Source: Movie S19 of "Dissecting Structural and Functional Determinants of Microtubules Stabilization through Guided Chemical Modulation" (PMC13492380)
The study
The authors make paclitaxel derivatives that stabilize microtubules with different lattice structures, and test how motor proteins and the neuronal protein Tau respond.

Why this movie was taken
It belongs to a cell-free series comparing Tau binding on differently stabilized microtubules. Unlabelled, partly biotinylated porcine brain microtubules, here probably assembled with paclitaxel present from the start, are fixed to glass through anti-biotin antibodies. Purified Tau441-mCherry is the only fluorescent protein (shown in orange, TIRF microscopy); the microtubules themselves are not visible in this channel. Tau is added at 10 nM and filmed for 4 min, then at 40 nM with the same area filmed again; this is probably the 40 nM step. Single panel, one image every 7 s, clock 00:00:00 to 00:03:58. Scale bar 5 µm.

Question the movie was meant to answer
How does Tau signal distribute along these microtubules, and does its distribution or intensity change over time?

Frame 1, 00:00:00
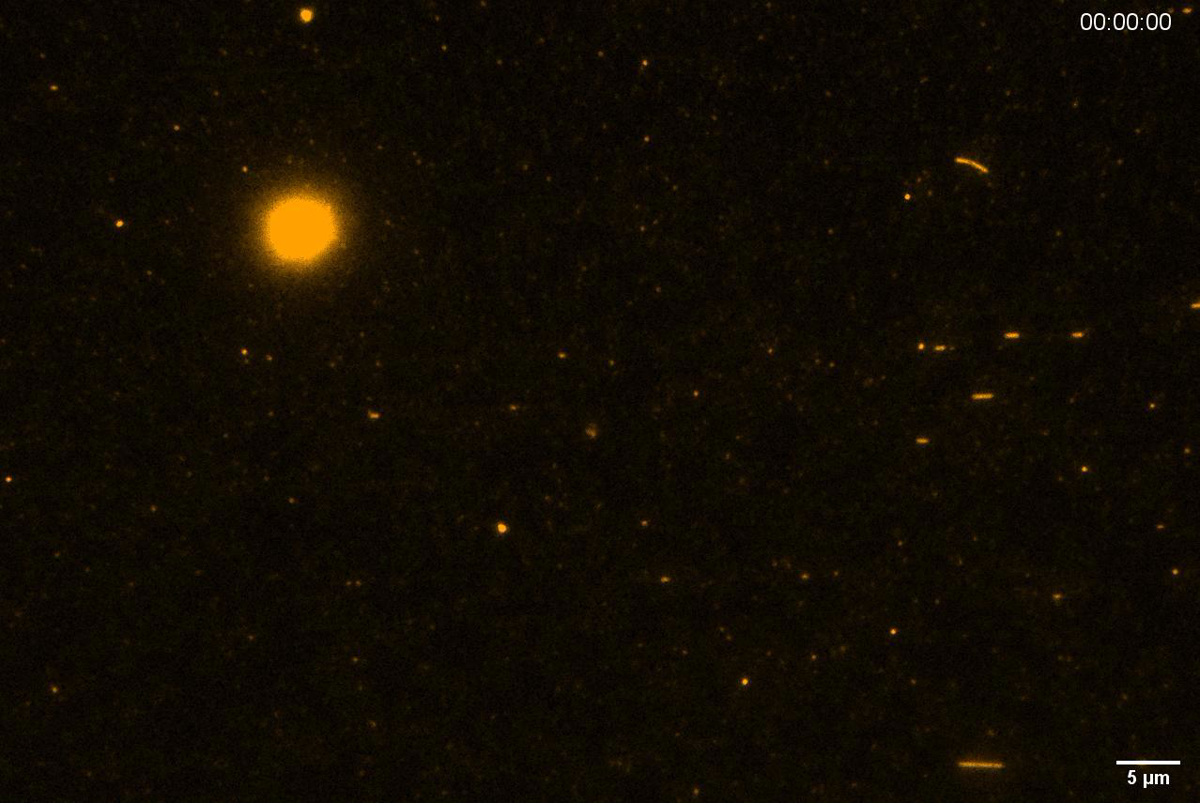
Tau441-mCherry is partitioning between solution, glass and microtubules, with its dense binding confined to a few short stretches. Tau is a disordered neuronal protein whose repeat domains bind along protofilaments, bridging neighbouring tubulins. In other reconstitutions it binds in two ways: as scattered, rapidly exchanging molecules, or as cohesive envelopes that grow cooperatively from their edges and can shield the lattice from kinesin-1 and severing enzymes. Envelopes are known to favour a compacted lattice; paclitaxel tends to expand it, though Tau can locally re-compact it. The experiment therefore uses Tau as a reporter of the lattice left by the drug, asking whether dense regions appear, spread or disappear.

At time zero, Tau already marks several sharp segments, about 1 to 3.5 µm long, one of them gently curved. Most share an orientation, and some lie nearly end to end, suggesting patches on one long microtubule. With tubulin unlabelled, however, fully coated short microtubules could look the same. Faint Tau binding between the segments is barely detectable. The isolated spots are probably single Tau molecules or small clusters, on glass or lattice, and the saturated round body is probably an aggregate. If this is the 40 nM step, some segments may predate it, formed at 10 nM.

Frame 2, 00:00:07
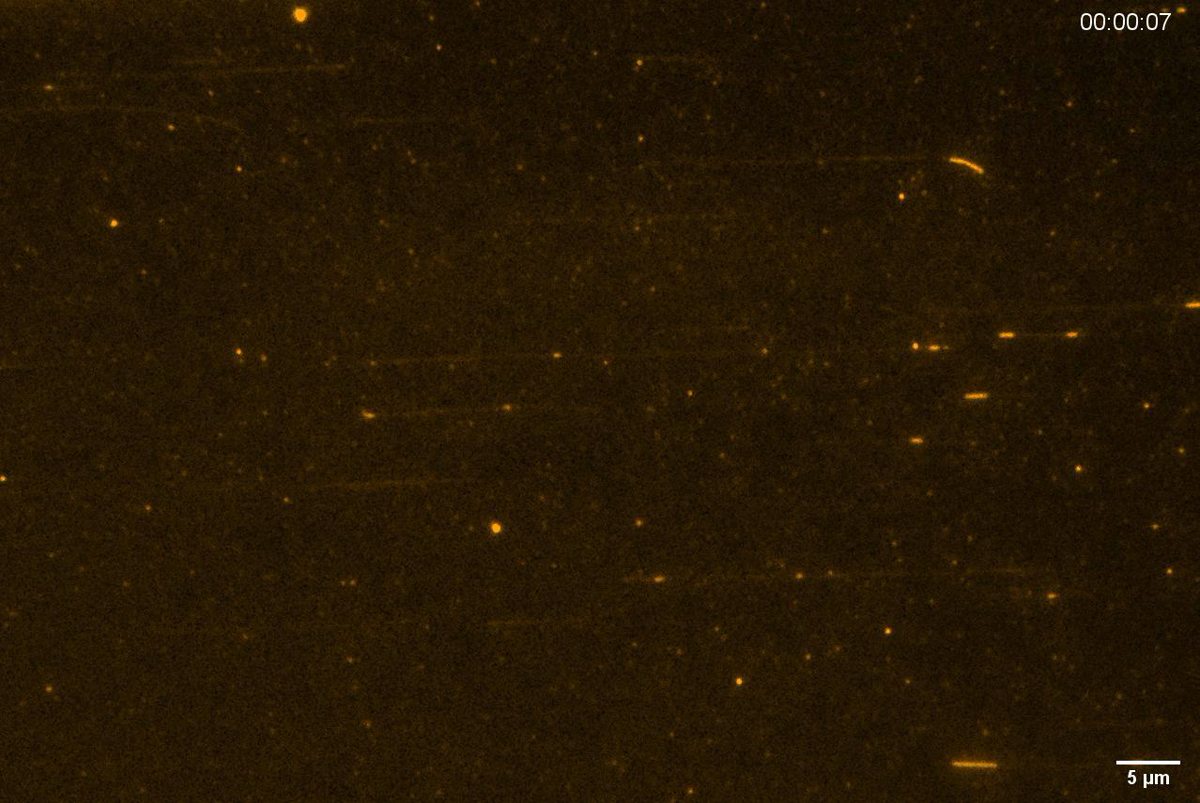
Fresh Tau has probably just reached the chamber and begun binding sparsely along microtubules that were undetectable 7 s ago. Diffuse mCherry signal has risen across the field, as expected if soluble Tau has increased, and faint threads, some tens of micrometres long, now trace the lattices. Display rescaling alone is unlikely, because the isolated spots have not brightened to match. The large aggregate has gone, consistent with solution exchange carrying it away.

The threads help settle the earlier ambiguity: at least some dense segments are patches on longer microtubules. Two lie on one faint thread, and the curved one continues a long, weakly decorated filament. The same lattice can therefore hold both dense and sparse Tau.

The dense segments keep their lengths, so new Tau has mostly added weak binding rather than extending patches. That fits rapidly exchanging molecules loading first, while any cooperative edge growth, if the lattice permits it, would probably be slower.

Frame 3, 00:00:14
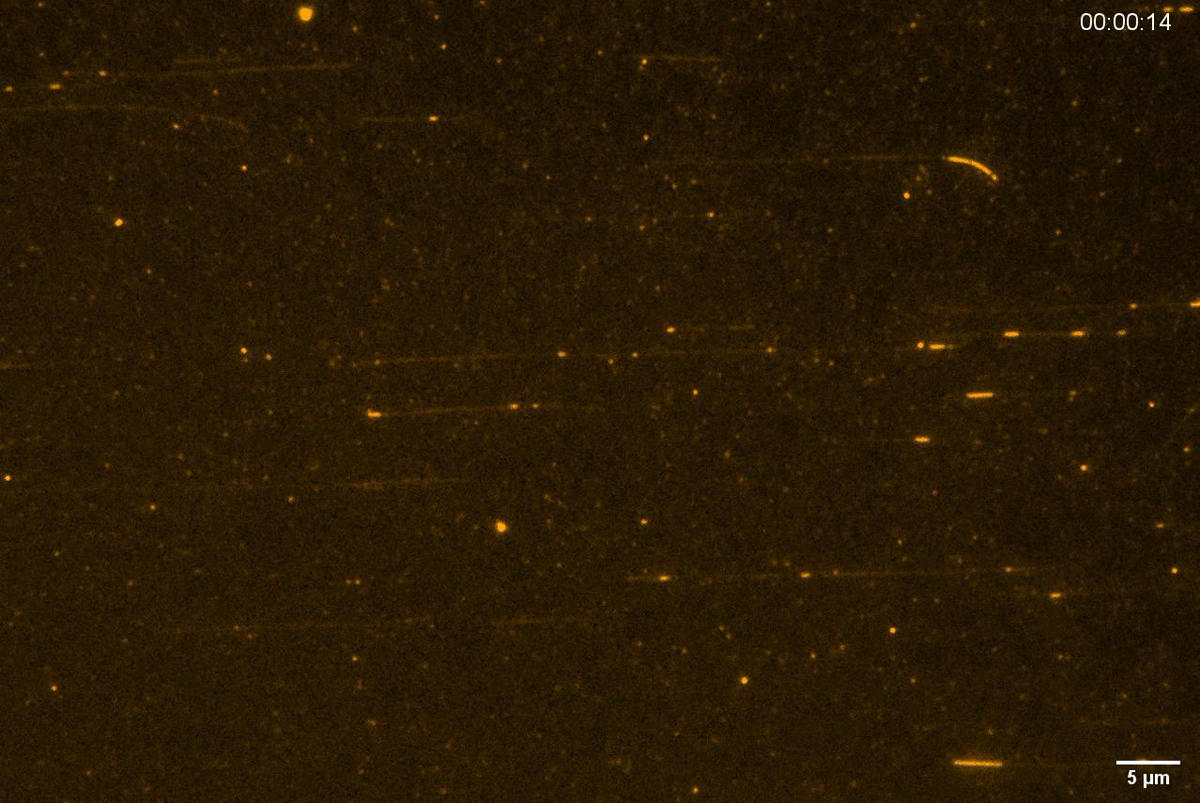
Tau is now extending its dense regions and seeding what look like new ones, so cooperative binding is following within seconds of the sparse loading. The curved patch has lengthened at both ends, from roughly 2.7 to 4 µm, while straight patches have gained at most a few tenths of a micrometre. Edge growth is what envelopes would show, with bound Tau favouring the next molecule beside it, probably by locally compacting the lattice. The faster growth on the bend is only one case, but in other reconstitutions dense Tau favours curved microtubules.

Several compact foci have also appeared on the faint threads, including one in line with the pair of segments sharing a microtubule. Their alignment with lattices argues against chance sticking to glass, so they are probably nucleation sites, though brief clusters are possible until they persist or elongate. Sparse Tau between them remains faint, suggesting the lattice admits dense binding only locally so far.

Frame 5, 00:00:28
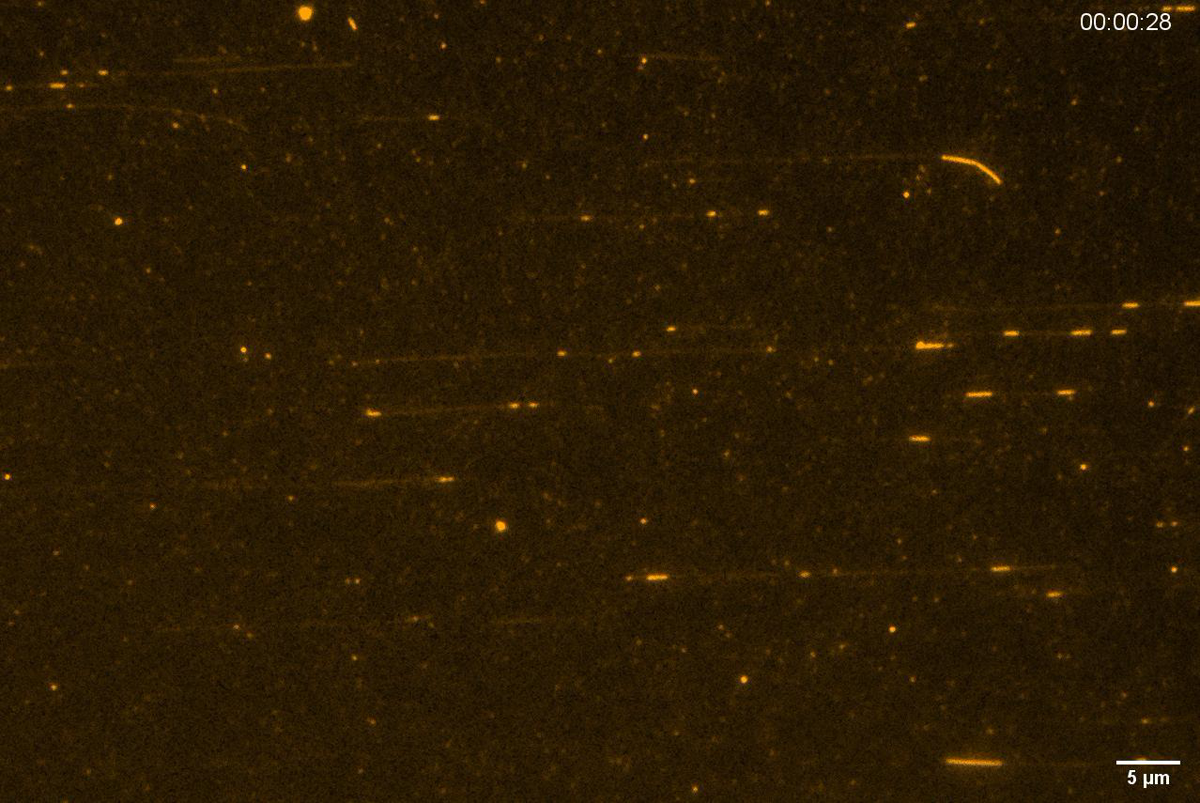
Several of the compact Tau foci have now elongated into dense segments, which supports the earlier reading of them as nucleation sites. At least four that were points or faint smudges on threads 14 s ago are now about 1 µm long or more, lying along the lattice. Others have persisted as points, so seeding does not guarantee growth.

Established patches are also uneven. The curved one has extended at both ends to about 5 µm, and the long straight one has gained about 0.5 µm, mainly at one end, so curvature is not required. Some shorter straight patches have barely changed. One patch has also grown up to a neighbouring spot, so the two now appear continuous.

Meanwhile, Tau on the intervening lattice stays faint. Addition next to bound Tau therefore outpaces uniform loading, as expected for cooperative envelopes. The stalled patches probably meet stretches harder to compact, perhaps because paclitaxel holds them expanded, but lattice state is not measured here.

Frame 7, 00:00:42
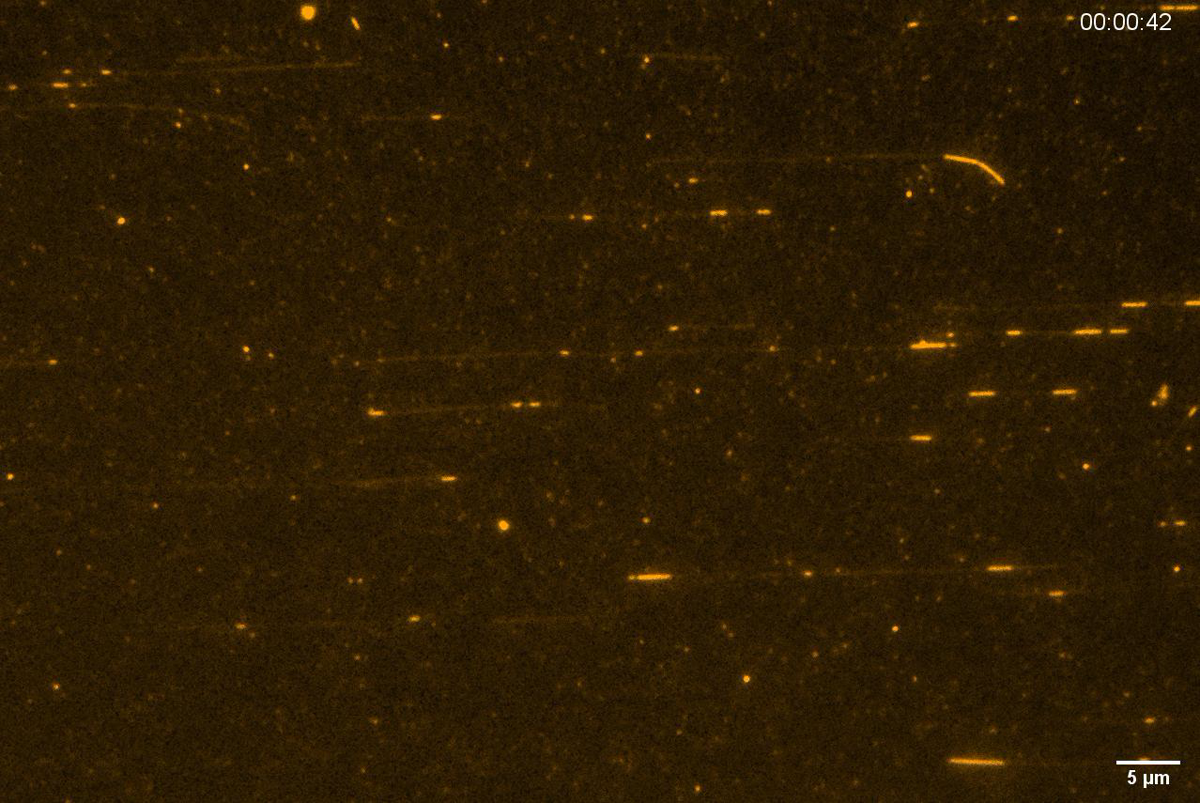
Tau envelope growth has become selective: some dense patches are still extending at their edges, while the two longest have nearly stopped. The curved patch stays near 5 µm and the longest straight one near 4.5 µm. The curved patch now fills the visible bend, and its inner end borders a straight, faintly decorated lattice. It may therefore have used up a favoured stretch, although the straight patch must have stalled for another reason.

Elsewhere, several patches have gained about 0.5–0.8 µm in 14 s, often mainly at one end. One has closed the gap to a neighbouring focus and now forms a continuous segment of about 3 µm. Two patches on another microtubule have come within roughly 1 µm of each other.

Foci are also still forming or strengthening on faint threads. Soluble Tau therefore does not seem exhausted, so local barriers, perhaps paclitaxel-expanded lattice, probably explain the stalls better. The irregular body that landed off the lattices is probably an aggregate.

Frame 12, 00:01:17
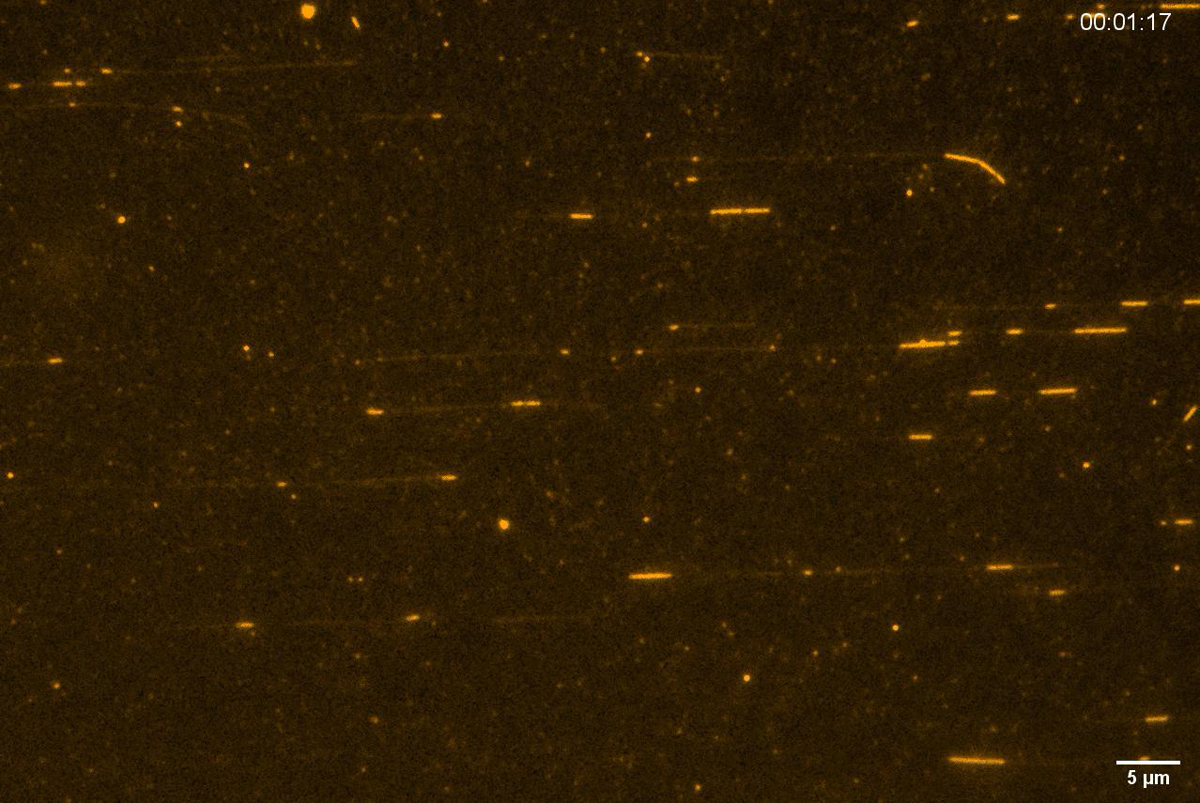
Tau envelopes are now growing mainly by filling gaps between neighbours, while many other edges have halted. On two microtubules, paired patches have grown toward each other: one pair now forms a continuous segment of about 4 µm, and the other, about 4.5 µm overall, is split only by a narrow notch. In both, the outer ends have barely moved since the foci first formed. The facing edges advance at roughly 30–40 nm/s and do not clearly speed up as the gap narrows, so bare lattice flanked by dense Tau does not seem easier to convert. Fixed boundaries at the outer ends, where the lattice may change structure, fit better, though lattice structure is not visible here.

Elsewhere growth is strongly one-sided: two patches gained about 1 µm at one end in 35 s, also roughly 30 nm/s, on lattice with no dense neighbour close ahead. Another lengthened by joining a new focus that arose beside it. New Tau foci on the faint threads, including the one leading to the curved patch, persist for several frames, so seeding continues and soluble Tau is still available. The curved and longest straight patches remain stalled, strengthening the case for local barriers. Sparse Tau has not thickened.

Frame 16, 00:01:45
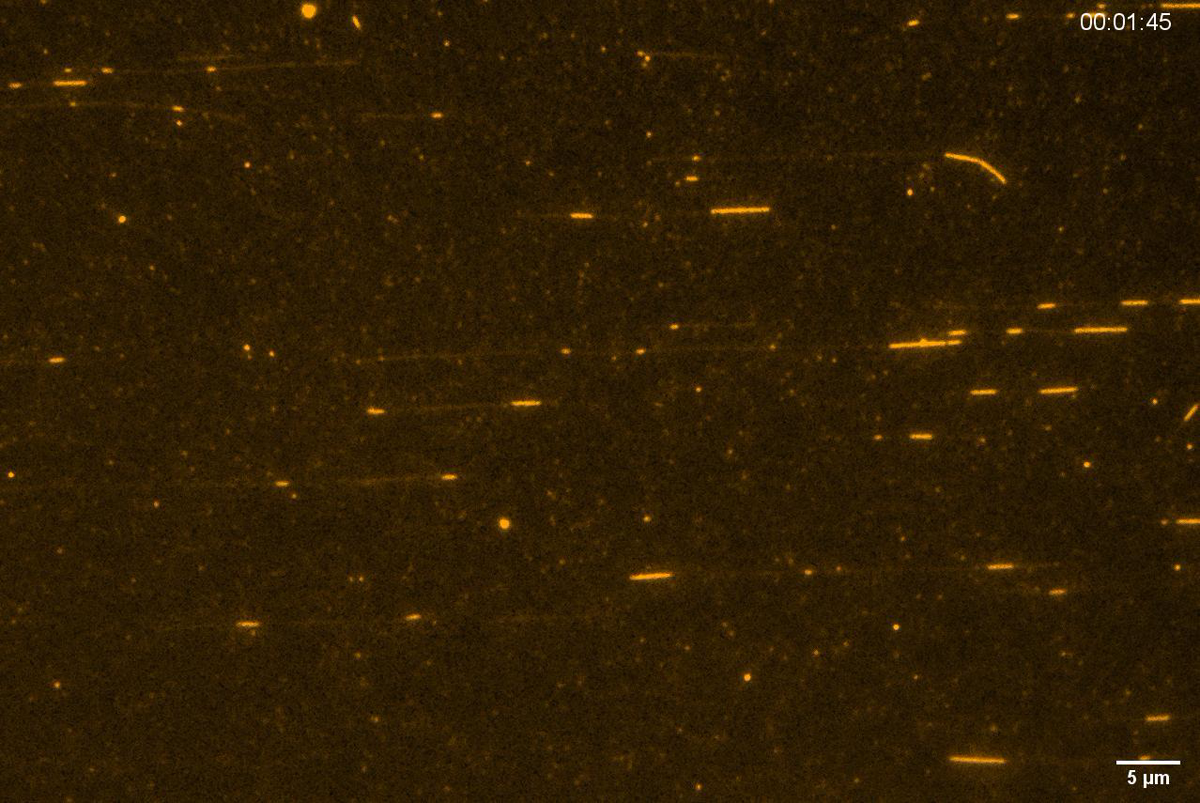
Tau envelopes are completing their mergers while their outer edges move little. The notched pair fuses within about 14 s into a single 4.5 µm segment, and two shorter clusters likewise fill their narrow gaps. The outer ends of all three stay put, as they have since their foci formed, so each pair has seeded at the two ends of the stretch it finally fills. Such ends could mark lattice boundaries; assembly with stabilizing drugs is known to be able to leave protofilament-number switches and defects [PMC8713758]. Flanking Tau alone explains less, because the two shorter gaps close slowly, at about 10–15 nm/s.

One outer edge nevertheless shows that a stall need not be permanent. In the patch overlapping the round spot, the end facing bare lattice pauses for about 14 s, then advances roughly 0.9 µm in the next 14 s, about 60 nm/s and faster than the gap edges. That suggests a barrier crossed by chance, perhaps a locally expanded stretch, rather than an absolute limit. A neighbouring focus also elongates to about 1 µm.

Two new Tau foci appear and persist, one on a faint thread and one in line with an established patch. Seeding therefore continues, while sparse Tau remains faint and the curved patch stays stalled.

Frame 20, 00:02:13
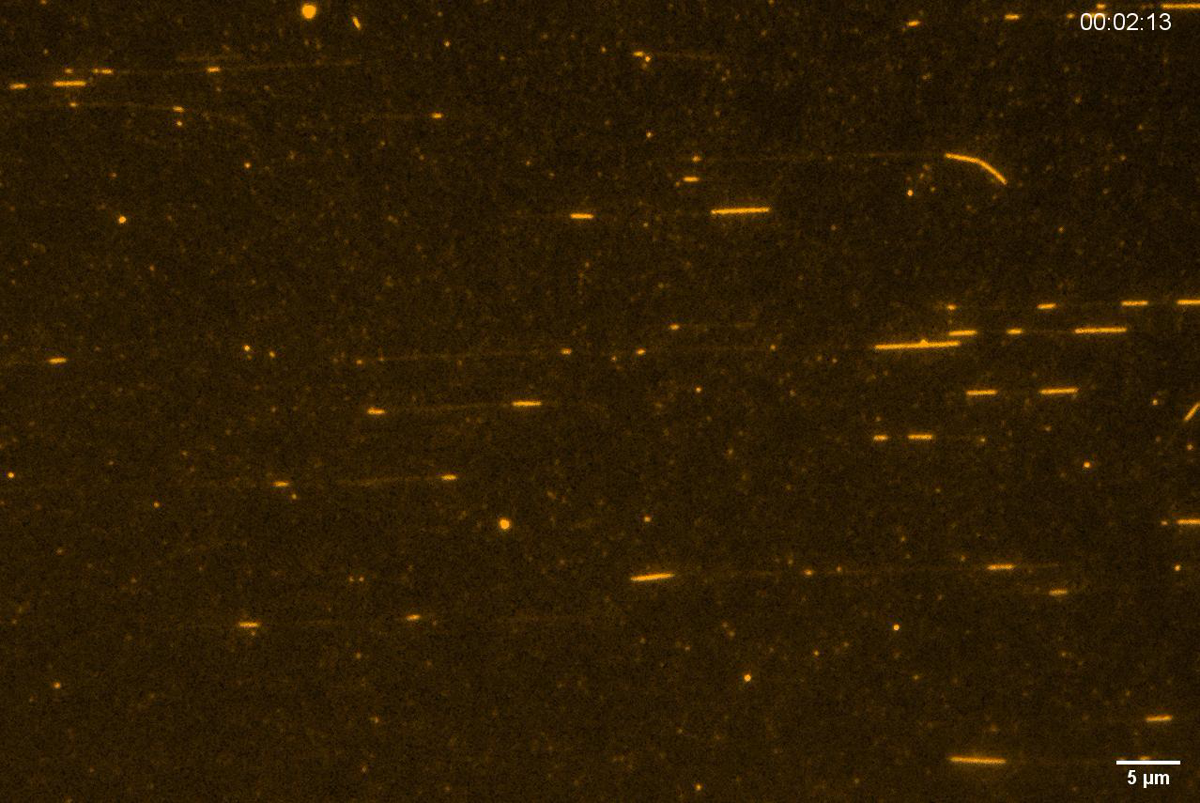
Tau is now extending only a minority of its envelopes, and each advances mainly at one end. The patch overlapping the round spot first closes a last notch near one end, then pushes its opposite edge about 1.2 µm into sparsely decorated lattice. Nearly half of that gain comes in a single 7 s interval, while the closed end stays put. This supports uneven advance past local obstacles, and shows that growth does not require a dense neighbour.

On the adjacent filament, a short patch lengthens steadily by 0.8–0.9 µm toward the next patch in line, and a former focus reaches about 1 µm, again toward its neighbour. Microtubule polarity, which is unmarked here, cannot by itself explain the one-sidedness, because the pairs that merged earlier grew in opposite directions along what look like single microtubules. Differences in the lattice at the two ends explain it more simply.

New foci in line with or beside established patches persist for at least two frames, so nucleation continues. The curved patch and several long straight ones remain stalled, so free Tau is probably not the limit.

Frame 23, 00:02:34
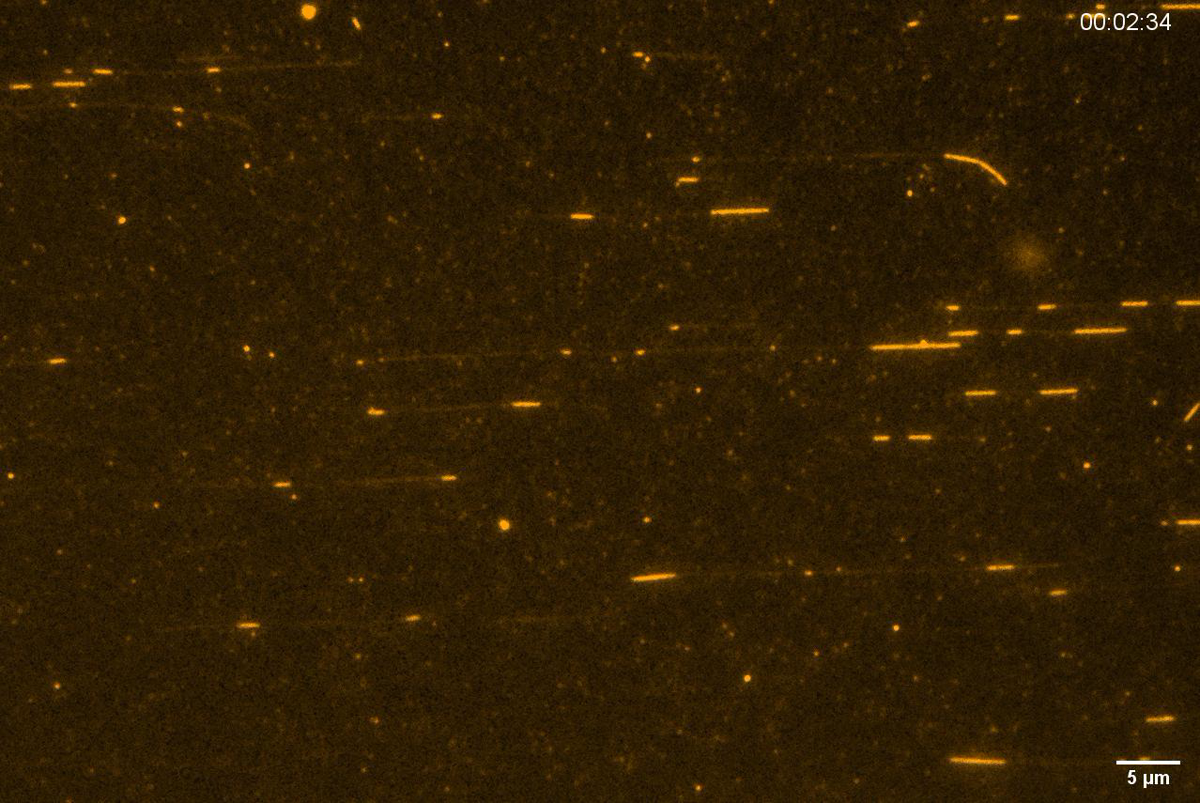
Tau envelope growth is slowing further: several edges still creep, but most dense domains hold their length. The patch overlapping the round spot, which had been advancing about 1.2 µm over a similar time, adds only about 0.3–0.4 µm at its leading edge, mostly early in the interval, then halts. This continues its stop-and-go advance and fits another local obstacle. The short patch near the microtubule leading to the curved domain gains about 0.4 µm at one end, a focus above the merged patch lengthens to about 1 µm, and a domain on the far-left filament adds about 0.5 µm, so young domains can still elongate. The curved domain creeps slightly at its bent end, by little more than 0.1 µm.

One small merger occurs: a recent focus fuses with the short patch beside it on a left-hand filament, giving a domain just over 1 µm long. No clear new nucleation is seen, and sparse Tau on the threads remains weak. The patches may be approaching a limit set by the lattice they can convert. The diffuse Tau signal has not fallen, so a shortage of free Tau is less likely.

A bright body, probably an aggregate, appears off the visible lattices, then blurs within 7 s, as if leaving the surface rather than seeding an envelope.

